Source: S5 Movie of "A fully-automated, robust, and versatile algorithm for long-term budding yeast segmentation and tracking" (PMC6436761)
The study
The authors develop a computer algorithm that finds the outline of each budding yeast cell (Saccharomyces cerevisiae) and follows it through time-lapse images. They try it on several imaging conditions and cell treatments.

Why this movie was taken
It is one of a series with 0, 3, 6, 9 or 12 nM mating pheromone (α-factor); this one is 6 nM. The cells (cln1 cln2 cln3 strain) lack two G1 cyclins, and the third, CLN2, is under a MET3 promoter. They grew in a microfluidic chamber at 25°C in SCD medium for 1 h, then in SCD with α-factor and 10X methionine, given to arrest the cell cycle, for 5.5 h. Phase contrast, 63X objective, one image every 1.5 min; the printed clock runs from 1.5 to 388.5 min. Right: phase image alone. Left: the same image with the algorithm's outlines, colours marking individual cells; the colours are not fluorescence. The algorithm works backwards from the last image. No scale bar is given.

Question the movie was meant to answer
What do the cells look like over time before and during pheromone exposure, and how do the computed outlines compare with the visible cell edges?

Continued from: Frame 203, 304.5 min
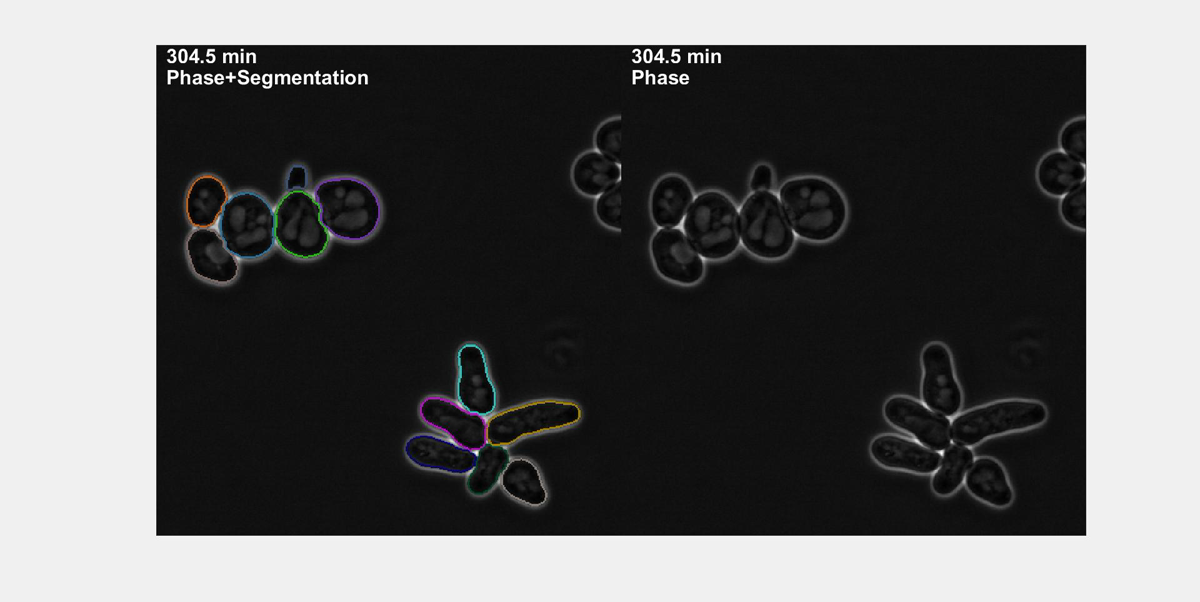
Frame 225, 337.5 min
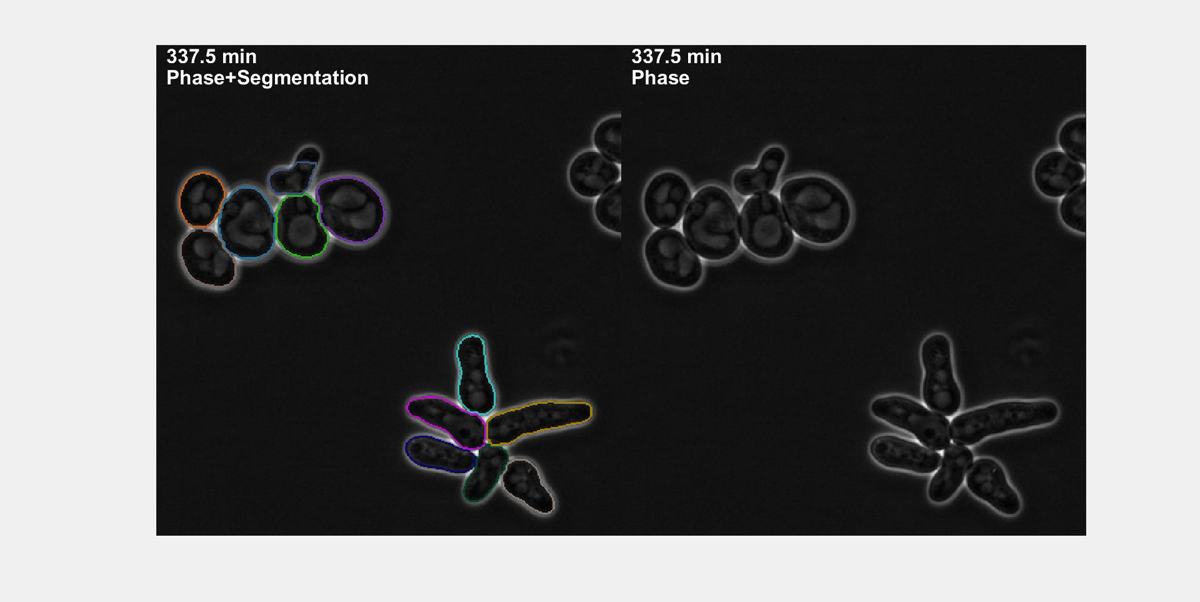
The second escaped chain cell is building a true bud, but the bud has changed where it grows. Its finger lengthens until about 321 min on a pinched base, and a pale body visible inside from 310.5 min is probably an inherited vacuole; from about 321 min a pale strand also runs through the neck from the parent, so the thin-projection alternative now looks unlikely. Between about 320 and 327 min a side lobe swells near the base and tip extension slows, leaving the bud bent and irregular by 337.5 min. No boundary separates lobe and finger, which favours one bud whose Cdc42 and secretion moved to a second cortical site; pheromone competing with budding polarity is one possible reason. A second bud from the parent beneath is less likely but not excluded. The parent itself does not grow meanwhile, and its vacuole rounds back into one large body.

The cluster stays unbudded. Five of its cells keep extending, the last-born now as a waisted shmoo, but the blunt early-elongated cell has stopped at a constant length and its interior looks granular. The chain cells remain broad in the same medium, so polarisation differs between these cells at this dose; the large inner one, though, has begun to lengthen toward its free side without widening. From 327 min the outline clips the bud's tip, perhaps because backward tracking follows the lobe.

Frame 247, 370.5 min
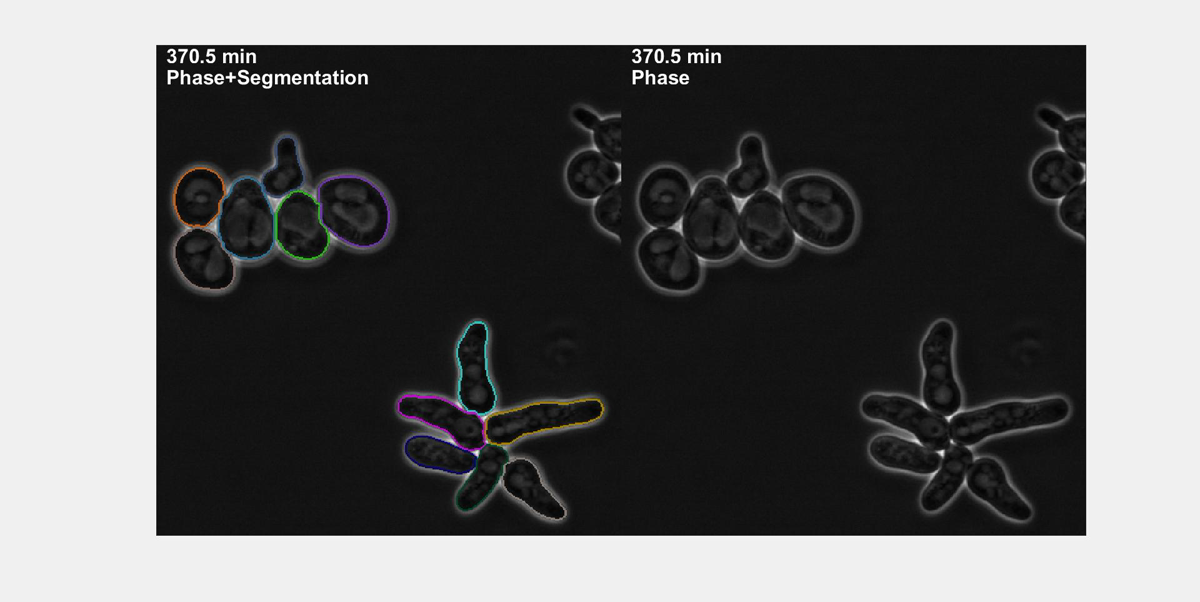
The second escaped cell's irregular bud grows little after about 345 min and is probably a separated daughter now. Pale material still crosses the neck at 337.5 min but a dark line closes it by 354 min, and the parent, which had stalled while the bud grew, starts enlarging again, both as expected after cytokinesis. The daughter keeps its angle until 366 min, then swings upright within one 1.5-min step, too fast for growth. Septum digestion would loosen the joint like this, although flow or crowding could also turn it. Finger and side lobe turn together, which favours one bud with a shifted growth site over my alternative of a second bud beneath. The outline, which had clipped the finger, encloses the whole daughter from 367.5 min.

In the group at the field edge, a broad cell puts out a bump around 350 min that is a slender finger by 370.5 min. It resembles the chain's early buds, so it may be a third escape, but a thin projection is possible and this group is not outlined.

Most cluster cells keep lengthening unbudded, while the blunt cell stays at constant length. The large inner chain cell lengthens by about 14% toward its free side without widening and now tapers there. Late pheromone polarisation, the start of budding, or squeezing between its neighbours could explain that.

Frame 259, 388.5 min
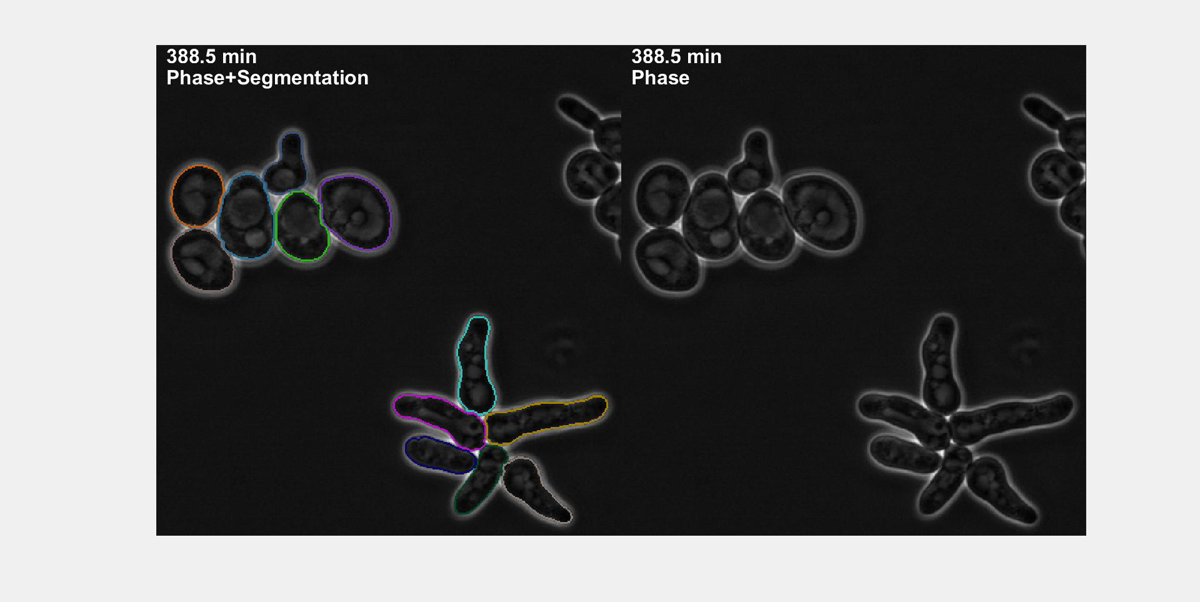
The movie ends with the two groups still responding differently in the same 6 nM pheromone. Five cluster cells stay unbudded and lengthen further at their outer tips, so arrest, growth and a persistent polarity site remain coupled after more than five hours. The blunt cell still does not lengthen. The large inner chain cell gains about 7% in length at constant width but has formed neither a bud nor a narrow projection. Its growth is clearly directed to the free end; crowding from both sides could do this as well as pheromone.

The finger on the edge cell becomes longer and stouter on a narrow base, which strengthens the case for a third escape from arrest, though cropping hides much of its parent. From about 373 min a second narrow body shows beside the lowest edge cell, too cropped to identify. The irregular chain daughter stays almost upright and enlarges by about 12%, mainly by broadening rather than by extending the finger, so it keeps growing as a cell of its own.

Chain-cell vacuoles rearrange within minutes without new buds; one end cell goes from a curved body to three round lobes by 376.5 min, then to two. My earlier descriptions of one or several vacuoles were therefore momentary shapes, mixing possible fission and fusion with lobes rotating through focus. The outlines fit the free edges well but stay notched at one crowded chain contact.

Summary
Cln2 with Cdk1 normally carries these cells through Start, while α-factor signalling polarises Cdc42-directed secretion. Before the scheduled switch near 60 min, round to oval cells bud. Cells probably committed earlier keep budding afterwards; the last early bud in the outlined groups appears by 84 min. Budding then pauses until about 195 min, but cells keep growing, as expected if CLN2 shutoff blocks Start without stopping biosynthesis.

The two groups then diverge. In the cluster, two outer cells are clearly elongated by 189 min, the cells from the late budding events follow between about 180 and 261 min, and all six are elongated and unbudded by 388.5 min; the longest is then almost five times as long as wide. The chain cells mostly enlarge as broad cells with changing vacuoles, although one lengthens toward its free side after about 321 min. Two chain cells bud late, at about 195–202 min and 291 min, and each parent stops growing while its bud grows. The arrest therefore leaks, perhaps through MET3 expression or Cln-independent Cdk1 activation. A broad edge cell's outgrowth from about 350 min may be a third escape. Sudden one-frame swings at chain joints suggest daughters separating after cytokinesis.

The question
The movie answers both parts clearly for these few cells. Before exposure (1.5 min) cells are round to oval and bud; early exposure (102 min) still shows ordinary buds. By 189 min some elongate, and by 304.5–388.5 min the cluster holds long, blunt or waisted projections while the chain stays mostly broad, with late buds.

The outlines follow free edges closely, including new buds and long projections, usually just inside the bright halo. They are weaker at crowded contacts (irregular early in the cluster, notched between chain cells) and in the frames before a sudden swing: one cell's end is cut off at 166.5–169.5 min and one finger is clipped at 327–366 min, both recovering as the cell turns, which fits backward tracking. Accuracy is judged only by eye, and edge cells are not outlined. In the other movies, 0 nM cells stay mostly round and 9 nM cells elongate more often, but each shows few cells and the response varies within a dose.

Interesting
1. Escape and polarisation look mutually exclusive: late buds come only from broad cells, never from the six polarised ones. The chain resembles the 0 nM movie, where round cells swell and bud late, from about 235 min. The split need not follow microcolony, because at 12 nM shmoos and swollen, late-budding cells touch each other in one group. Cells may differ in pheromone response, with responders held more tightly in G1, possibly through the Cdk inhibitor Far1. The pattern is clear, the cause is not. A FUS1 reporter with Whi5, and a *far1* mutant, would test this.

2. Both escaped chain buds begin narrow, and the second then swells near its base (about 320–327 min) while tip growth slows. Narrow late buds also form at 0 nM, so pheromone is not needed for the narrow phase; prolonged apical growth after a long G1 is likelier. The bent second bud is seen once, and competing polarity sites remain a guess. Polarity and septin markers, with and without pheromone, would separate these ideas.

3. One blunt cluster cell slows from about 255 min and gains almost no length between 304.5 and 388.5 min, with a granular interior, while its neighbours lengthen by about 40–70%. It may have lost its polarity site, adapted to pheromone or become unhealthy. The stall is clear but seen once. Polarity and viability markers, then pheromone washout, could distinguish these.

